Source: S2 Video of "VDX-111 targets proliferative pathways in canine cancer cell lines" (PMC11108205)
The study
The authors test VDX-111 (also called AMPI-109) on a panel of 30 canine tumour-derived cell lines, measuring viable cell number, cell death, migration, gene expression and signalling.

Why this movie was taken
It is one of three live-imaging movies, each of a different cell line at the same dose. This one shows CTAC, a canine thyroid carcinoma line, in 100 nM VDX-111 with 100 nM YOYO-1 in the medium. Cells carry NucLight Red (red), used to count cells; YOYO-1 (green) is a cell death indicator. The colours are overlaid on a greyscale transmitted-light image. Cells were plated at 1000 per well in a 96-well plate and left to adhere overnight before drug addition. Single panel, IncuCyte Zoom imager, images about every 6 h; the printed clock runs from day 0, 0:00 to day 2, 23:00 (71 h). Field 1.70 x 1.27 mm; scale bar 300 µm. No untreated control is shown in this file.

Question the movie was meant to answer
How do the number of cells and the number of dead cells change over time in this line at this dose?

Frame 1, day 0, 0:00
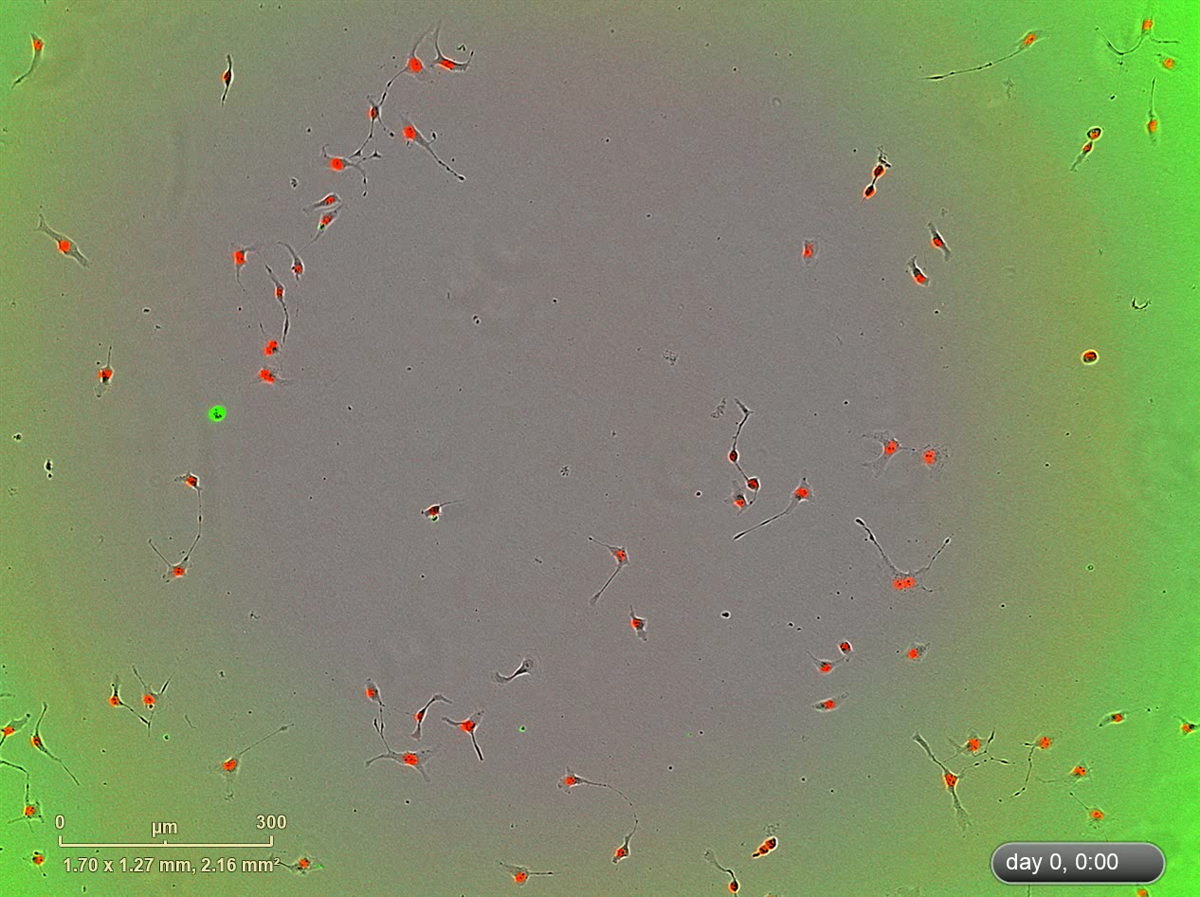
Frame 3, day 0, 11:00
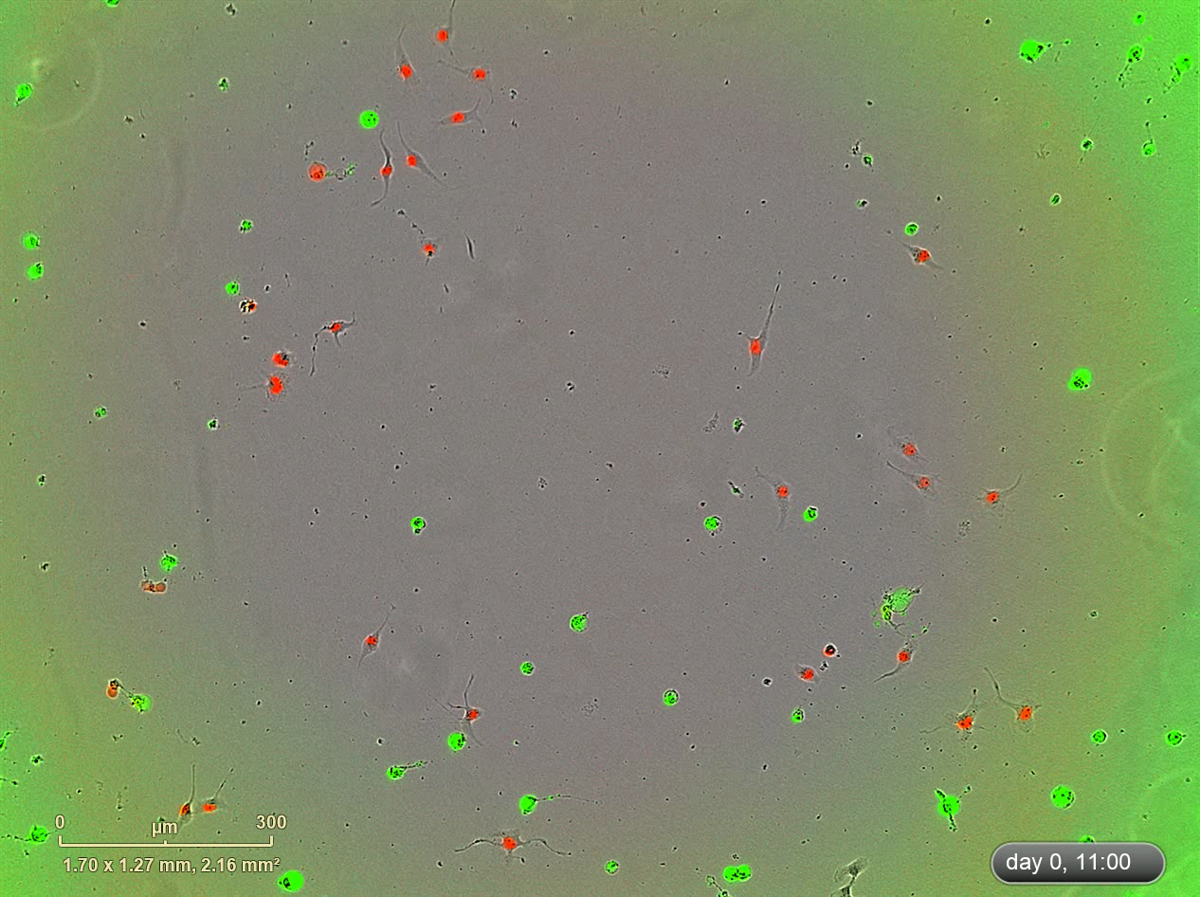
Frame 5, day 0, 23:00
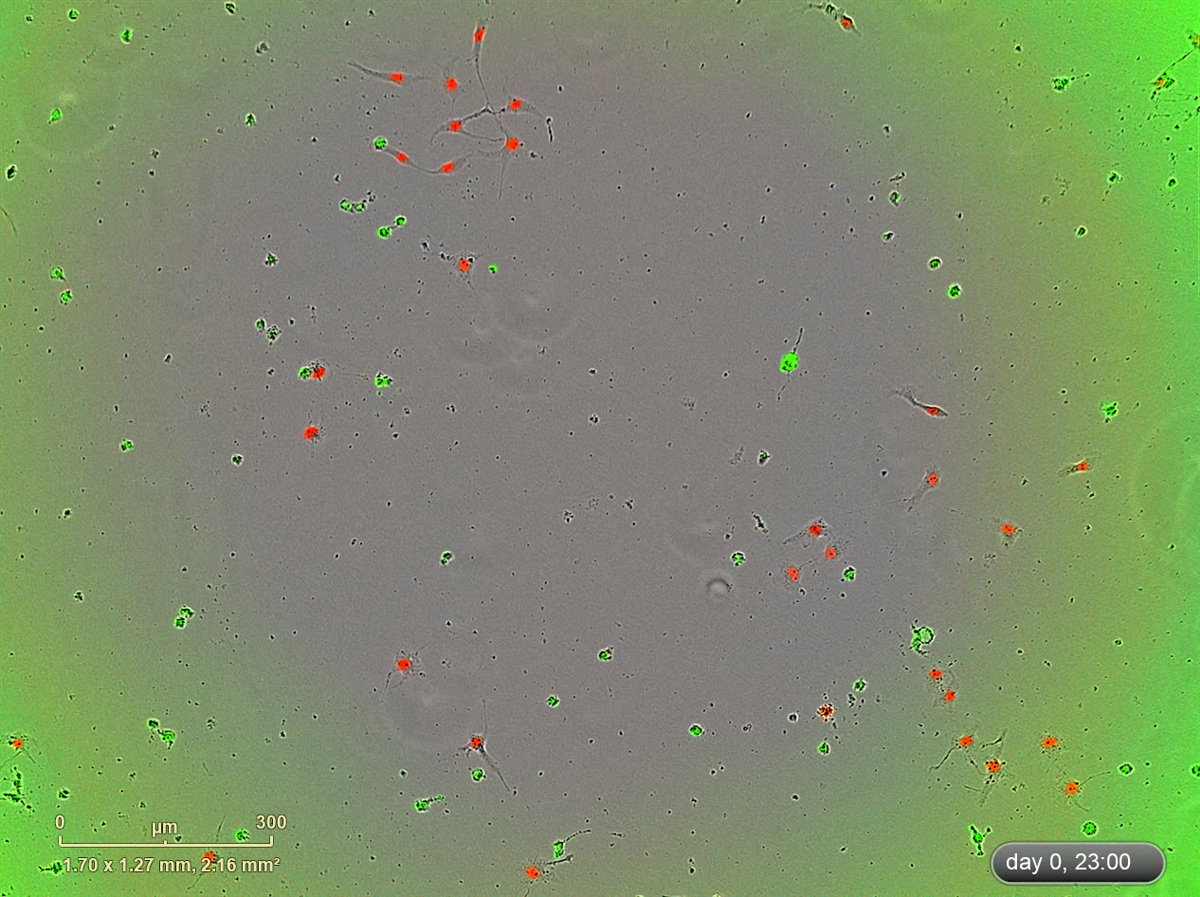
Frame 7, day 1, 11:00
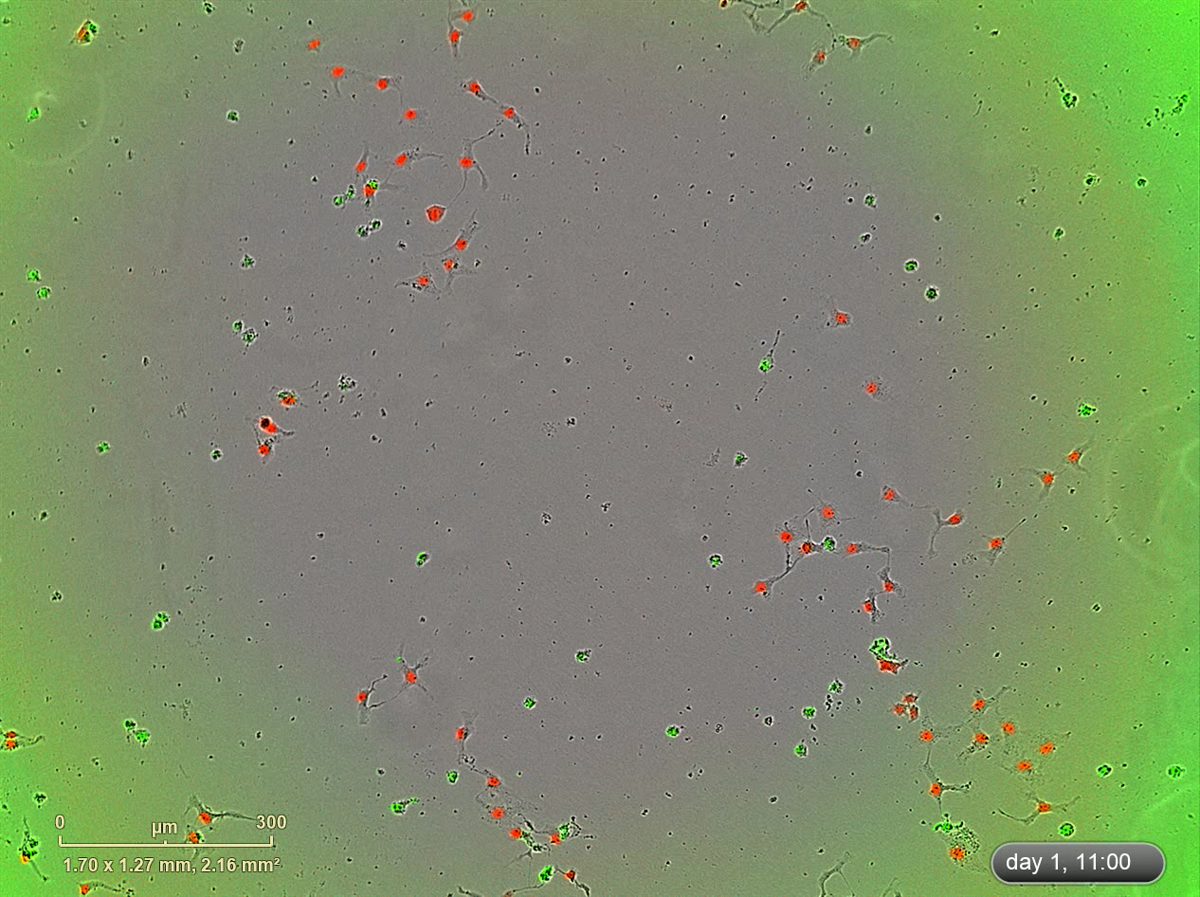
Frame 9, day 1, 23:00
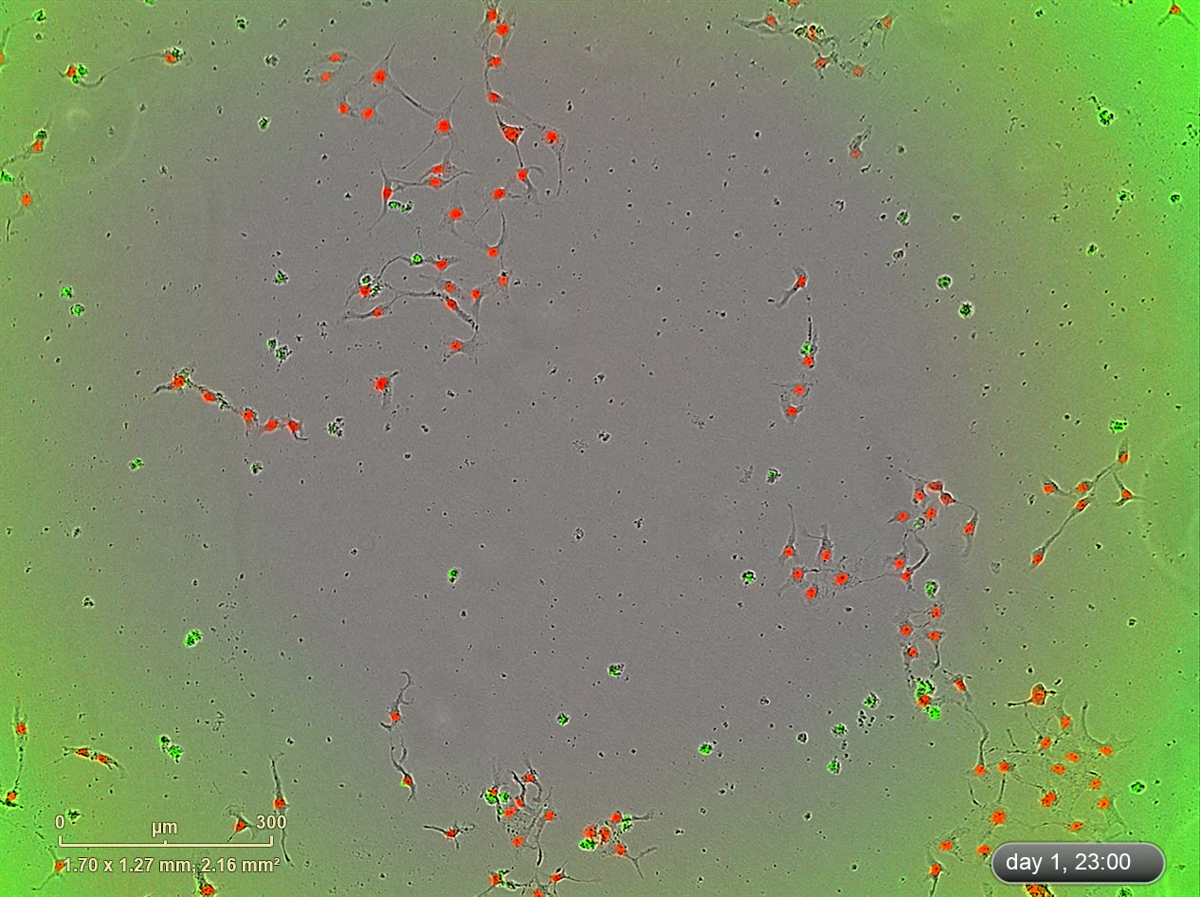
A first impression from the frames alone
A cell appears to lose or sever its long processes during the death wave, survives among the beaded remnants and later sits where new labelled cells appear. Seen: at 5 h this cell has two long branches. At 11 h its body is compact but still carries NucLight Red, with a beaded string on one side and a separate thin fragment without nuclear label on the other. At 17 and 23 h a compact labelled cell surrounded by beaded material persists there. At 29 h it is a bright-rimmed wedge, and at 35 h several labelled cells occupy the neighbourhood. Inference: the process loss and beading look like the start of the death programme in other cells, yet this cell excluded YOYO-1. It may have reached an early injury stage and recovered (anastasis-like), or pruned its processes as a local response. If so, rounding and beading do not commit a CTAC cell to die, and survival may partly be recovery rather than pre-existing resistance. Identity across 6 h gaps is probable, not certain.

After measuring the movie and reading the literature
Surviving cell leaves its arms, then possibly divides
In one of one cells followed, a thyroid cancer cell lost its long arms while many neighbours were dying in the drug, stayed flat and free of death dye, and possibly divided a day later; nothing seen shows that it had begun to die and come back, but pictures 6 hours apart cannot rule that out.

What cannot be shown comes first: no caspase reporter, no untreated CTAC movie, and 6 h gaps, so neither the cause of the process loss nor a brief death stage can be tested. The automatic division test was insensitive.

The event itself is real, in one cell. The branched cell at 5 h is followed to 29 h in steps of 7-44 µm, while the nearest other red nucleus is 93-143 µm away. The tip of its left process stays at one place on the dish in 6 of 6 frames, against a chance of 0.6-2.0% per frame, and becomes the end of the beaded string. Where its right process had been, an unlabelled spindle appears at 11 h; this piece creeps and failed a strict fixed-position test (3 of 6 frames), so its origin is inferred. The nucleus shows no YOYO-1 above threshold in 5 of 5 frames.

The reading as recovery from early death is not supported, though not excluded. In 3 of 3 frames from 11 to 23 h the cell is flat, with a weaker bright rim than about nine in ten of 17 cells imaged one frame before death. The bright wedge at 29 h does have a rim typical of pre-death cells, but also of rounding for division: at 35 h two nuclei flank the spot with their midpoint 6 µm away. That geometry fits 2 of 48 nuclei in that frame and 0.6% of random points, but it missed divisions elsewhere. I call division possible, about 65%.

Beading is not specific to dying cells: by eye, about 7 of 26 central cells show beaded or varicose processes at clock 0, and one other live cell keeps a beaded tail for about 30 h. Against my reading, 7 of 8 hand-picked sites with beads at 5 h were dead by 11 h, compared with about 5 of 8 with smooth processes. So beading may still raise the risk of death; it does not commit every cell. In Bliley only parentless beaded strips were seen; neither other movie shows the whole sequence.

The simplest account is that stuck processes tore or were left behind by a living cell, about 60%. The nearest paper opened describes rear fragments torn from endothelial cells carrying a Bartonella mutant. What remains new is one case in a drug-treated carcinoma cell, plus a piece that excluded YOYO-1 at 11 and 17 h and was bright at 23 h.

The paper plots only counts, ratios and cell cycle. A deciding test is 5-10 min imaging with a caspase reporter and untreated CTAC.

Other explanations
1. Anastasis or sublethal injury then recovery, about 15%. For: timing; beaded neighbours mostly died (7 of 8); the 29 h bright rim is in the pre-death range. Against: 3 of 3 frames at 11-23 h show a flat body. Not excluded; needs a caspase reporter, not run.
2. Local pruning or process degeneration triggered by the drug, about 15%. For: one process beads, the other becomes a separate piece, body healthy. Against: beads at clock 0 in about 7 of 26 cells. Cannot be separated from tearing without untreated CTAC and dense imaging.
3. Cell replacement, about 7%. For: 6 h gaps. Against: fixed tip, no new corpse at the site, no other red nucleus within 93 µm.
4. String and spindle are debris from another cell, about 3%. For: the spindle creeps. Against: both lie where this cell's processes were.
5. Drift or display artefact: rejected; drift corrected on debris, and the only exact repeat is frames 13-14.
6. Wedge not mitotic (brief stress rounding), two immigrants at 35 h: about 35% for the division part. For: pre-death-like rim, a third cell did arrive nearby. Against: symmetric pair, 0.6% at random points.

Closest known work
Nearest opened: PMC4063953 (passages): HUVECs infected with a Bartonella mutant fail to retract their rear; the thin link breaks, leaving a fragment that moves for hours, while the nucleated body remains. Same: piece without a nucleus left by a cell whose body persists. Differs: infection, endothelium, repeated, break seen directly, cell number falls.
PMC7842913 (passages): BepC fragmentation through stabilised adhesions, stated not to be apoptosis or necrosis. Bacterial effector.
PMC4490561 (passages): apoptotic monocytes form beads on a string after blebbing; not found in the neuronal or epithelial lines tested. Those cells die.
PMC6170572 (passages): anastasis review; recovery shown after shrinkage and blebbing with the inducer washed out. Neither seen here.
Not opened, abstracts in search only: PMC9786993, PMC7617726 (migrasomes on retraction fibres), PMC11042361 (tumour cells shed nucleus-free fragments in narrow channels), PMC4941275 (AMPI-109 apoptosis in breast cancer lines).
Left as new: one case in a canine carcinoma cell in VDX-111, and the late YOYO-1 uptake of the piece.

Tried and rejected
Division control: bright red cell then two nuclei recovered only the target among 14 candidates; pair geometry fitted 2 of 48, 0 of 31, 0 of 63 nuclei although red counts rose, so the test is rare but not sensitive. Spindle as a fixed landmark: failed, 3 of 6 frames. Automatic death calls found only 17 pre-death cells, used as shape reference only. Beaded versus smooth fate: 8 hand-picked sites each, by eye, 7 versus about 5 dead by 11 h; too few and selected for a risk estimate. Bliley registration failed after frame 9 and those frames were not used. Spindle measurement picks other objects in frames 2, 8 and 9.

